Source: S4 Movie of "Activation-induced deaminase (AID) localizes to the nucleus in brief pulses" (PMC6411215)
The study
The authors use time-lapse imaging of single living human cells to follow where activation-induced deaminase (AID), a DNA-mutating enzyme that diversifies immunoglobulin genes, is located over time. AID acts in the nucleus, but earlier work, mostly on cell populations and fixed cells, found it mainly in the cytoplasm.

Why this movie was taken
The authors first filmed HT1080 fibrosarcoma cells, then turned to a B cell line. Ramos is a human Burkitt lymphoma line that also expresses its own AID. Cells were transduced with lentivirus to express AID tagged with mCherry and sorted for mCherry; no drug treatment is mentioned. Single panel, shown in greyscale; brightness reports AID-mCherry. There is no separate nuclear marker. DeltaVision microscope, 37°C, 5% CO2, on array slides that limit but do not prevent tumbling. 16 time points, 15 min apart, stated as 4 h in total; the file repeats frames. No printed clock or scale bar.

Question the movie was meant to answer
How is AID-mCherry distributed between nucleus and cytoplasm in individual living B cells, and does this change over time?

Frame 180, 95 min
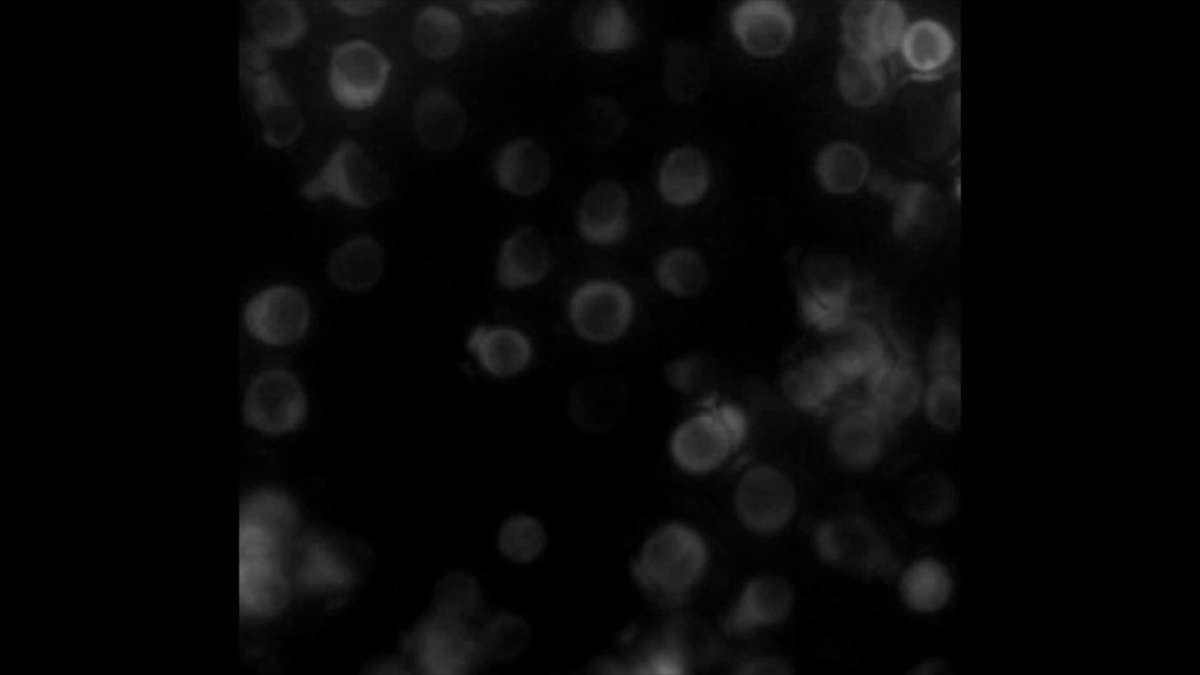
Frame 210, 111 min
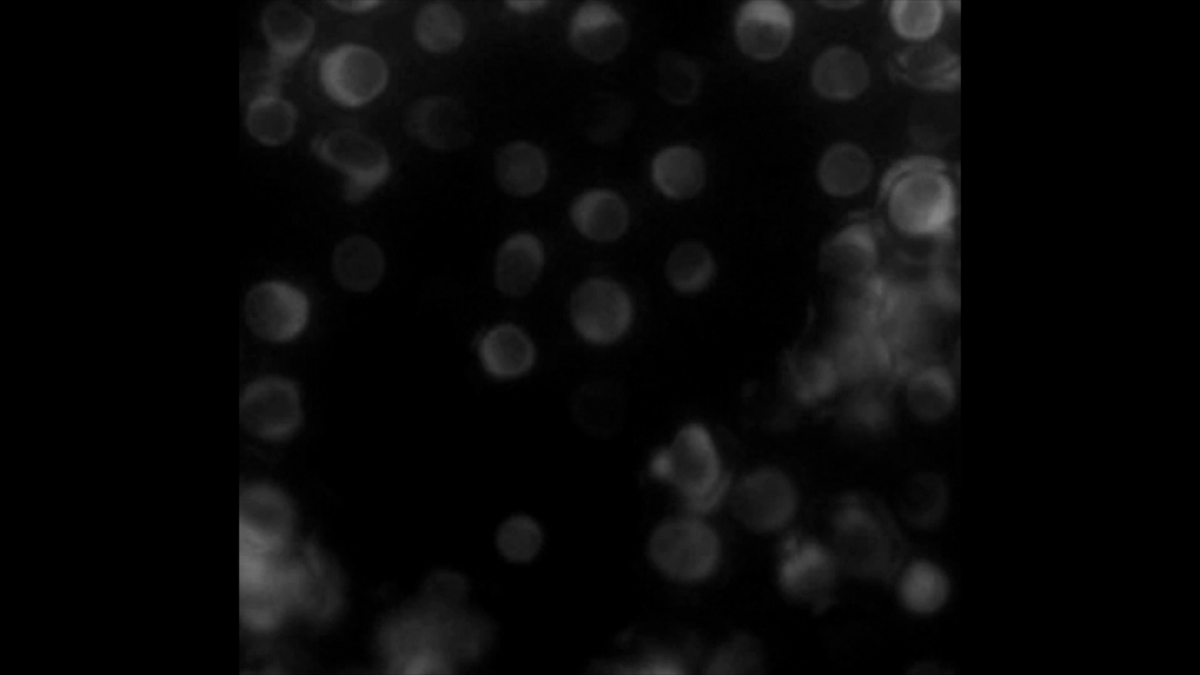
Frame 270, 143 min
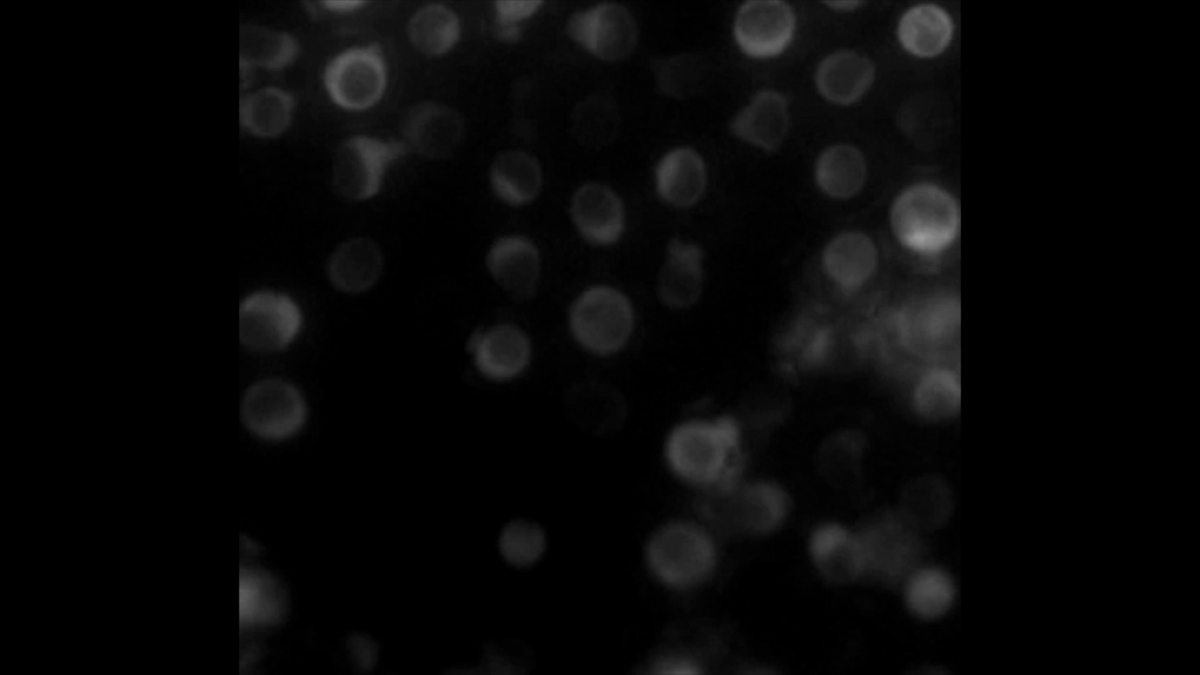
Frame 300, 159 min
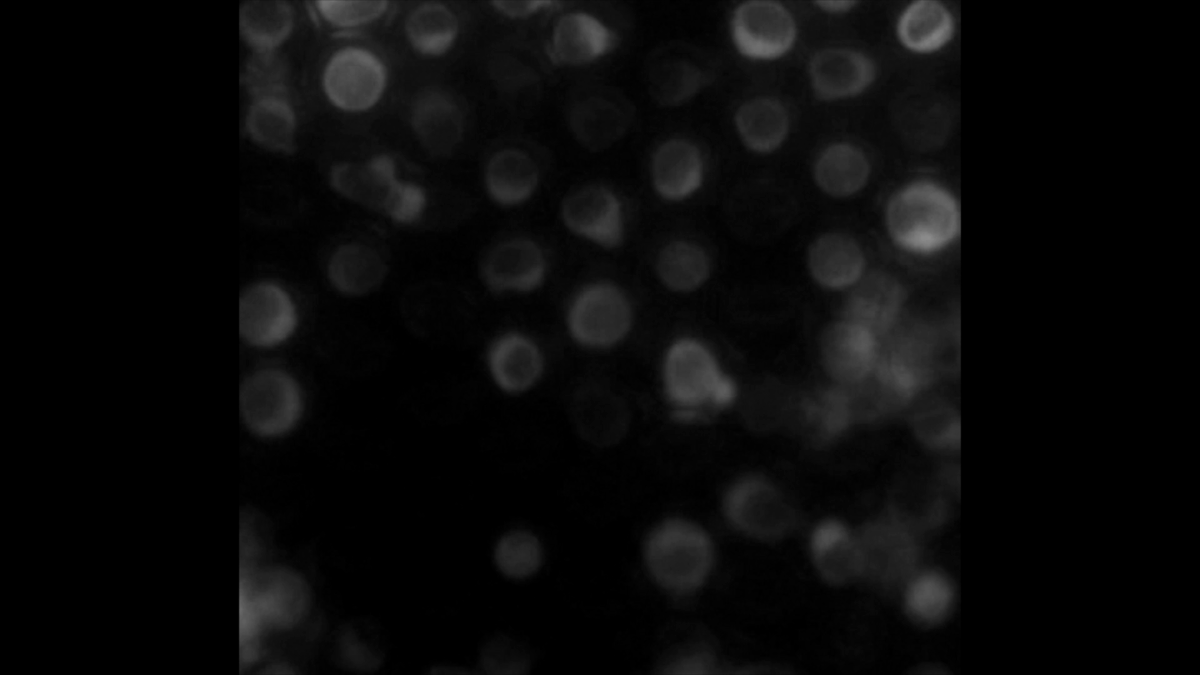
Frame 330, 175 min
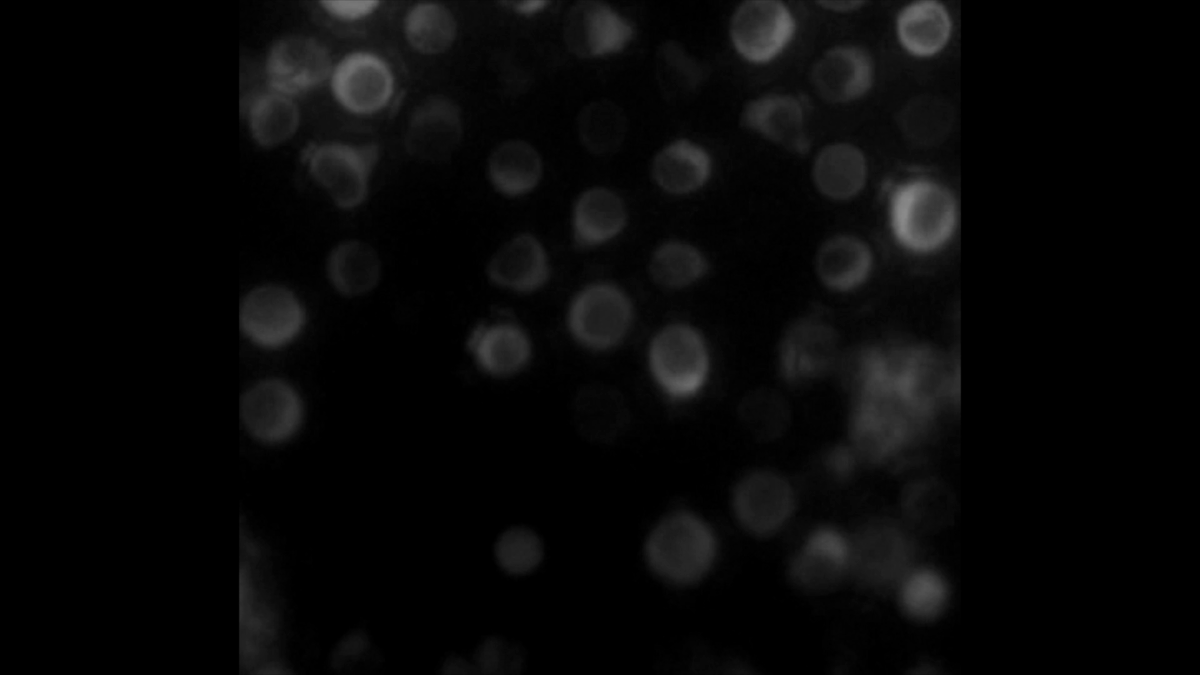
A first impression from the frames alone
One-sample loss and return of AID exclusion in a cell that stays in place. Seen: AID-mCherry forms a ring or crescent around a dim disc at 111 min, is almost even at about 127-130 min, and forms a crescent on nearly the same side at 143 min. By 159 min the disc is one of the cell's clearest. The cell does not move sideways. Established: AID is imported and is exported by CRM1. Inference: this is the movie's best-placed candidate for a brief nuclear pulse shorter than about 30 min. The return to the same side slightly disfavours random rolling, but the outline softens a little and there is no nuclear marker.

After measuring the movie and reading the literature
Published B-cell "pulse" could be a roll
In one B cell the dark centre in the AID signal disappears for a single 15-minute sample and then returns; the authors already published this as a nuclear pulse, but the movie cannot show whether AID entered the nucleus or the cell simply turned over.

What cannot be tested comes first: Ramos cells were filmed without a nuclear marker, focal series or inert second colour, so whether AID entered the nucleus is not decidable here.

The observation itself is right, for one cell and one sample. The movie has 16 real samples. In the arrowed cell the dim disc inside the AID-mCherry ring disappears at s9 only: the darkest-to-brightest ratio goes 0.39, 0.69, 0.44, against 0.38-0.58 in its other 15 samples. The centre fills while the outer profile hardly changes. One detail is wrong: the cell does move, by 7.6 and then 11.9 px, more than most tracked cells.

It is not new. S2 Fig shows these four samples of this cell as its example of a nuclear pulse in Ramos, and the text concludes that B cells pulse as fibroblasts do.

What can be added is how strong the example is. The Methods say the slides did not prevent tumbling, and the bright side of tracked cells turns about 50 degrees between samples. The same one-sample loss occurs 10 times in 225 windows, in 9 of 28 tracks. If HT1080 rates held, about one pulse would be expected (inference). The S5 cell that appears to be the paper's second example loses exclusion twice, each time with the bright side moving by about 140 degrees. S5 overlaps S4 and is no independent repeat.

Several measurements count against a roll. The target's crescent returns within 21 degrees; only 15 of 130 comparable changes are that small. An optical model of an off-centre nucleus in a sphere fits the target less well by roll (cost ratio 1.47) than any of the nine look-alikes, and allows nuclear/cytoplasmic AID to rise from 0.10 to 0.61; 2 and 1 of 50 ordinary windows do as much. Others count against a pulse. In simulations with known answers, 14 rolls gave ratios up to 1.28 and 14 pulses at least 3.5; the target sits between, nearer the rolls, and rolled cells can look just as even. Real cells are not spheres, so this is not a verdict. I withdrew my earlier argument from a softer outline, because that index falls when the centre brightens.

My reading is close to even: reorientation 47%, partial nuclear entry 45%, focus or shape 8%. This concerns the Ramos examples only; the HT1080 pulses have a nuclear marker in Fig 1B. The score is low because the event is already published.

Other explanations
A. True, partial nuclear pulse, about 45%.
For: points a-c. With the event's nuclear/cytoplasmic (N/C) ratio freed, it rises 0.10 to 0.61 at constant cytoplasmic density (50 to 49); 1 of 50 random non-event windows shows as large a rise, 2 of 50 as large a cost ratio, 3 of 50 as large an event-sample misfit ratio. Pulses exist in HT1080 cells with a nuclear marker (Fig 1B).
Against: 14 simulated pulses gave cost ratios 3.5-10 and N/C 0.80-1.28; the target (1.47, 0.61) reaches neither range. In event-sample misfit ratio the target (1.32) is not the highest look-alike (1.35 and 1.37 in two S5 events) and barely exceeds simulated rolls (maximum 1.29). Real cells fit worse than simulated ones, which compresses these ratios.
B. Focus or shape change alone, about 8%.
For: outline 9% smaller; edge sharpness divided by cell brightness is 0.83 of its neighbours in time, as low in only 5 of 214 other windows.
Against: that index falls automatically when the centre brightens, and the unnormalised outer profile is nearly unchanged. The field is not defocused at s9: median edge of 26 cells is 0.132, the highest of all samples.
C. Mitosis: no division seen.
D. Repeats, saturation, bleaching: excluded as causes, though repetition makes one sample fill 30 frames.

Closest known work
PMC6411215 (source, opened): nearest; same cell, same event, reading given as a pulse. Left as new: only a caution, namely the roll-versus-pulse test, the look-alike count and the overlap of S4 and S5.
PMC4565580 (Le and Maizels 2015, opened): Ramos AID-mCherry with DAPI by high content screening, usually cytoplasmic (example N/C 0.80 untreated, 1.34 after leptomycin B); no single-cell time course in the passages read.
PMC3852760, PMC4914351 (abstract openings only): damage-induced nuclear AID, not spontaneous one-sample events.
PMC11536124 (abstract opening only): 3D imaging of suspension cells in rotating droplets; does not test AID.

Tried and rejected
- Evenness as a test of pulse: simulated rolls reach the same values.
- "Stays in place" as evidence against rolling: the cell shifts more than usual, and neighbours turn without travelling far (tracking only links moves under 28 px).
- Softer outline as evidence for defocus, used in my first draft: withdrawn, the index is divided by brightness, which rises at the event.
- S5 as an independent repeat: overlaps S4.
- Sphere-in-sphere fit as a verdict: separates simulated rolls from pulses, but the real cell falls between.

